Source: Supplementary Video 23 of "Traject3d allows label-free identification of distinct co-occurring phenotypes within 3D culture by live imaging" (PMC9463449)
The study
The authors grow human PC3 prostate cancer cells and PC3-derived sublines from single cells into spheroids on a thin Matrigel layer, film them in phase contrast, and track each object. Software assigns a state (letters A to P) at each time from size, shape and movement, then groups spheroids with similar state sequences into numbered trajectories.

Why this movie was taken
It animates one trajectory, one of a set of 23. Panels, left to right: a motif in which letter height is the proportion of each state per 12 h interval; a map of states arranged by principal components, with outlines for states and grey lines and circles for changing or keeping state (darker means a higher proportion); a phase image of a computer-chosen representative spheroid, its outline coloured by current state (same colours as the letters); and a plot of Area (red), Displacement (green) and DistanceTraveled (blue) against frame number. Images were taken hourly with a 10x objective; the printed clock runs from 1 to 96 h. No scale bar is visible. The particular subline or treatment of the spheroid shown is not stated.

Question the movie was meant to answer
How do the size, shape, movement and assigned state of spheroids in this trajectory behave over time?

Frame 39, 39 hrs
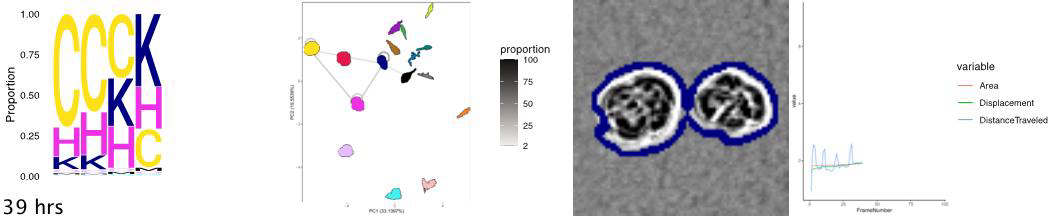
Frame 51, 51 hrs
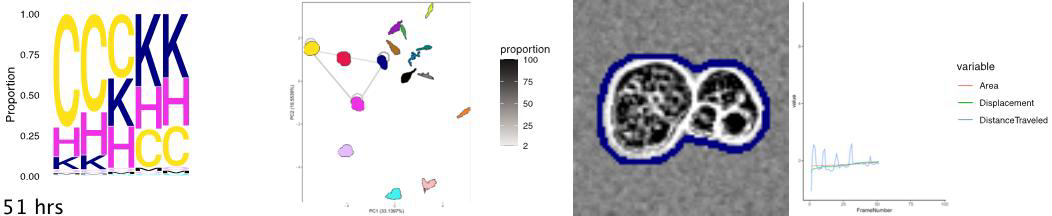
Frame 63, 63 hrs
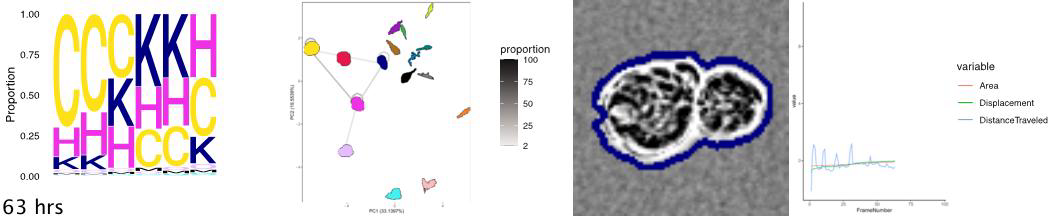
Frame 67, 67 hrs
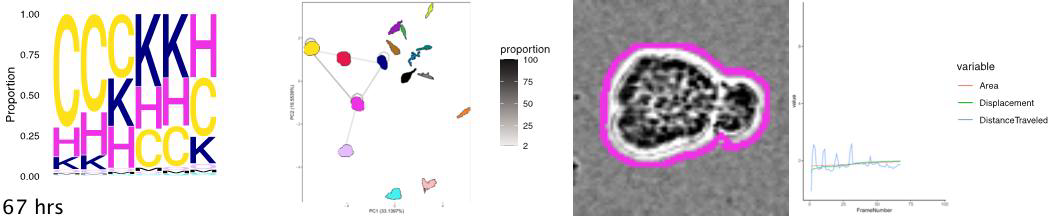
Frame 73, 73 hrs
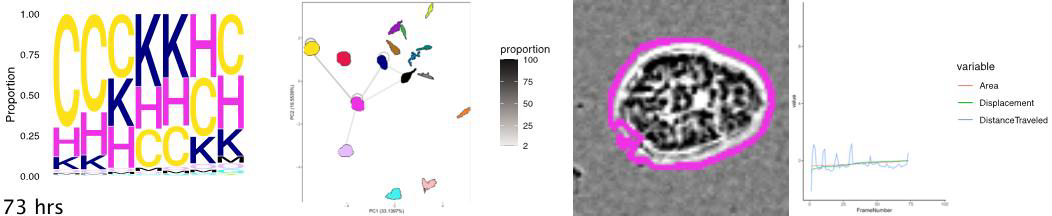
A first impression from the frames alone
Fusion stalls for about a day at a stable bright boundary, then the outlines merge within about three hours. Seen: contact broadens at 42 to 45 h, but a bright boundary and a necked outline last until 68 to 69 h; the contour is a smooth oval by 72 h. Established: a simple liquid-like aggregate pair should widen its neck progressively from first contact. Inference: a long arrest followed by fast merging suggests a barrier or switch at the interface, such as intervening matrix, slow junction maturation, or a tension change after rearrangement in the neighbour.

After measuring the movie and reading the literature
Two touching tumour spheroids merge late, not abruptly
In one filmed pair of prostate cancer cell clusters, a bright line separated the two for about a day after they touched and then faded over roughly nine hours; whether anything actively held them apart was not tested.

What cannot be tested comes first. These are hourly two-dimensional phase images of one pair, with no marker for matrix, junctions, tension or depth. A barrier or switch can be neither shown nor excluded.

Two PC3-derived clusters touch at about 37-41 h and form one smooth oval by about 72 h. The first reader saw a day-long stall at a bright boundary, then merging within three hours.

The boundary is real. A bright line divides the clusters from frame 42 to at least 63 and is far brighter than comparable lines inside the original cluster. It is saturated in the display and resembles the outer halo, so it marks an edge between rounded bodies, not necessarily a layer.

The stall is partly real. Contact widened clearly over 42-51 h, so the pair was not arrested from 42 h. Widening was not significant over 54-67 h. During 51-54 and 59-62 h the neighbour put out rounded cells, which deepens the measured clefts. Removing those frames gives a mixed answer: the summed cleft still prefers a plateau (BIC 94.4 v 99.5), the top cleft a straight line (58.5 v 62.4). That removal was chosen afterwards. Some delay remains possible.

The three-hour merge is mostly not supported. The closing ramp takes 7.5-14.5 h with all frames, and the seam dims over about nine hours, 63-72 h. One measure does change fast: aspect ratio falls from 1.88 to 1.43 between 61 and 64 h, as the neighbour pulls in its cells. The seam also shifts, from 54% to 67% of pair length, with the original side gaining area as the neighbour loses it. Absorption and overlap both fit.

Of three other clear pairs, two keep a seam to the end of filming and none shows a day-long seam that is then lost. Trajectory 14, however, also has a flat cleft before decline, which goes against my reading; trajectory 9 fuses within about 15 h of last contact.

The paper prints this pair before and after merging in Supplementary Fig. 11B and treats merging as a real event. In what I read it gives no fusion kinetics; Supplementary Fig. 12C was not opened. The nearest opened paper shows that matrix-coated ovarian spheroids resist coalescing, and departures from liquid-drop fusion are published.

Conclusion: one case of slow, uneven fusion with a long-lived optical seam. The coincidence of neighbour re-compaction with final merging is a lead from a single event.

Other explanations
1. Overlap in projection (one cluster over or under the other), about 35%, may hold together with the best reading. For: seam shift with near-constant total area; in Video 9 the smaller partner shrinks from view at 25-33 h. Against: no depth data, so untestable here.
2. Interfacial barrier or switch (matrix coat, junction maturation, tension), about 20%. For: saturated seam for about 21 h, plateau preference in two of three cleft fits that compare it with a line, a flat stretch in trajectory 14; coated spheroids are known not to coalesce. Against: contact widened over 42-51 h, closing took hours longer than claimed, no marker or perturbation.
3. Measurement artefact as the whole story (notches, halo, scattered cells), about 10%. Against: late smoothing is visible by eye.
4. Simple liquid-like fusion, about 10%. Against: plateau preference, aspect ratio rebound 1.76 to 1.88 at 55-61 h, no physical exponential fit.

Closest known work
Nearest, opened in passages: PMC8358442. Ovarian cancer spheroids with a basement-membrane-like coat do not coalesce within 24 h, early ones do, and collagenase IV restores cell entry and occasional coalescence. Same: spheroids in contact can resist merging. Differs: suspension culture, labelled cells, populations scored rather than one pair followed.
PMC7387529, opened in passages: spheroid fusion departs from the liquid-drop model. Same: liquid expectation already known to fail. Differs: other cells, scaffold-free.
PMC6514079, opened in passages: intestinal organoids in Matrigel collide and fuse; ROCK inhibition prevents it. Differs: no seam timing in the passages read.
PMC5338862, opened in passages: cancer aggregates coalesce in Matrigel, small into large. Differs: uses cell bridges.
PMC3554680, not opened (abstract opening in search): PC3 cluster migration and N-cadherin.
Left as new: only the hourly time course of one PC3-derived pair, with neighbour re-compaction near the start of closing.

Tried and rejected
First neck metric (principal axis) dropped because it fails once the lobes differ in size; it agreed on early widening. Cleft depth is sensitive to scattered cells and notches; refitted without those frames, a post hoc choice that gave a mixed answer (sum favours plateau, top cleft favours a line). Exponential fit gave no physical decay. First cross-movie script crashed, rerun in a check. Positive control: the cleft measure falls from 0.38 (frame 16) to 0.05 (frame 28) in trajectory 9 and stays mostly near 0.05 on single round spheroids. Not run: hourly analysis of trajectory 17, fits of delay in the other pairs, any depth or perturbation test. Three searches on arrested or delayed coalescence returned no matching result; openly licensed papers only.

